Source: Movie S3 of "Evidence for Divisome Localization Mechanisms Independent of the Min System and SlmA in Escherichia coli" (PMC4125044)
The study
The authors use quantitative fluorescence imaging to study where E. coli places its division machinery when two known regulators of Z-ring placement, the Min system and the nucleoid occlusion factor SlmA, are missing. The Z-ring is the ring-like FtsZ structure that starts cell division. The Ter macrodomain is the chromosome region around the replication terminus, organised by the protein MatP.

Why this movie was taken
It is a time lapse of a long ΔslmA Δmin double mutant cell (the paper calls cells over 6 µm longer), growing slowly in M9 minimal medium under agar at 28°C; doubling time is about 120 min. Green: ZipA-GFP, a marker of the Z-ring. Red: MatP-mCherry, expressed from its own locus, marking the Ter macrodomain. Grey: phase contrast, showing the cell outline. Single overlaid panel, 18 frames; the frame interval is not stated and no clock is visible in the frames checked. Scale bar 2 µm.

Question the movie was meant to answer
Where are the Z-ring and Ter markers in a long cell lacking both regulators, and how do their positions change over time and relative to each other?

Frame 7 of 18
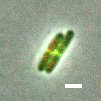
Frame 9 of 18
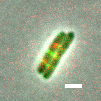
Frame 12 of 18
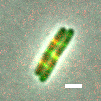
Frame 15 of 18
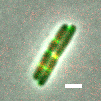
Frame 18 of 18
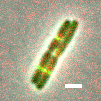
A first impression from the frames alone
Touching cells start constricting together although their Ter regions are in opposite states. Seen: the neighbour (farther from the scale bar) has MatP clusters on both sides of midcell from about frame 9. The other cell keeps MatP on its midcell ring through frame 16. Both still show midcell furrows by about frame 15, and midcell ZipA largely fades in both by frame 18. The gap from Ter departure to furrowing is therefore about six frames in one cell and zero or less in the other. Established: MatP links Ter to the divisome through ZapB and ZapA, and Ter normally stays near midcell until late in the cycle. Inference: without Min and SlmA, constriction may be timed by size, age or divisome maturation, with Ter departure neither triggering nor gating it.

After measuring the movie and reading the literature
Adjacent cells pinch together despite different chromosome-end positions
In one pair of side-by-side bacteria, both cells begin to pinch at about the same time although the last-copied part of the chromosome has left the middle of one cell and only partly left it in the other, a variable order that is already known from other E. coli experiments.

This is one pair of cells in one movie, and whether Ter controls constriction cannot be tested with it.

The Ter region normally stays on the E. coli division ring until late, held by MatP, ZapB and ZapA. The first reader noticed two touching cells without Min and SlmA that furrow together although Ter had left the middle of one and not the other.

I separated the overlay using blue, which is clean phase. In the upper cell MatP leaves midcell between frames 8 and 9 and is then absent from its ring (contrast negative in 9 of 10 frames), while both quarters are MatP-positive. In the lower cell MatP is on the midcell ring in 8 of 8 frames from 9 to 16 and off it in 17-18. The MatP-negative neighbouring ring excludes bleed-through, and lateral profiles exclude the phase gap.

Three results go against the first reading. The lower cell is not in the opposite state: by frame 13 it has a second MatP signal at its left quarter, so its Ter is split. The outer edges start to deepen near frame 12 in both cells, earlier than stated, with 5-95% of 72 settings between about 10.7 and 13.8. And axis brightening suggests that the lower cell leads by several frames, so 'together' holds only to a few frames.

Seen, then: in 1 of 2 cells Ter left about 3 frames before furrowing, and in the other a Ter signal stayed on the ring about 4 frames into it. In this pair, full departure was not an immediate trigger or a requirement. The claim that Ter does not gate constriction is not shown, because 2 of 2 cells had split Ter signals by about furrow onset. Similar size or age is the simplest cause, inferred and untested.

Movies S1 and S2 are the same images. In S1, 9 of 9 detected ring spots in frames 13-16 carry MatP above the cell body while cells visibly constrict, like the lower cell; early departure was not seen there.

The source paper describes the quarter shift with a central ring that persists and completes division; Fig 6E-F probably plots the upper cell. I viewed Figs 1, 4, 5 and 6; Fig S8 could not be opened. The lower cell and the comparison are not reported in what I read. Galli et al. (PMC5391129) already showed that Ter separation can come before constriction or with it, depending on growth. Buss et al. (PMC4388696) found that loss of MatP speeds constriction, so MatP is not without effect.

What is left as new is small: both orders in one pair of the double mutant, and unequal Ter behaviour in one cell.

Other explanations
(1) Splitting of Ter, rather than full departure, permits constriction: 2 of 2 cells have two MatP signals by frame 13, near onset at 12-13. Not excluded; the upper cell's delay then needs a second step. About 20%.
(2) Apparent simultaneity comes from contact, shared bending or shared phase halo. For: one free edge per cell, lower cell bent from frame 7, axis brightening differs by about 6 frames. Against: both outer edges deepen and both constrictions are plain by frames 16-18. About 12% as the full account of simultaneity.
(3) Lower midcell MatP is ZipA bleed-through, neighbour blur or phase light: rejected by the MatP-negative upper ring and the lateral profiles. About 3%.
(4) The lower cell's midcell signal is an unsplit pair or an extra chromosome: untestable without ter copy number; can coexist with the others.

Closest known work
Nearest: PMC5391129 Galli 2017 (opened): sister ter loci separate with or after constriction onset in slow growth and before it in fast growth; they also separate in cephalexin. Same: the order is variable. Different: Min and SlmA present, ydeV locus tag near dif, orders compared across media. Left as new: both orders in one touching pair of cells of the double mutant.
PMC4125044 (source, opened): early departure in a long cell; no furrow timing.
PMC4388696 Buss 2015 (opened): loss of MatP speeds constriction, also without SlmA; concerns rate, and argues against 'MatP has no role'.
PMC6046412 (opened): proposes a joint trigger for Ter release and division; the upper cell's early release does not fit simply.
PMC9426451 (opened, passages): constriction begins with FtsN arrival; no Ter comparison in those passages.
PMC4396457 (opened): review of the Ter linkage.

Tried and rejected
Midcell spot as phase gap, or as ZipA bleed-through: rejected. S2 as a replicate: rejected (same images as S1). Furrow onset at frame 15: revised to 12-13, stable over 72 settings. Axis brightening disagrees with the edge measure and is reported as evidence against exact simultaneity. A planned comparison with random positions along each cell was replaced by per-site standard errors (approximate, from pixel spread). Frames 1-3 were not used per cell (tilted pair; frame 3 green background raised). Red display gain varies between frames, so only contrasts within a frame were compared.

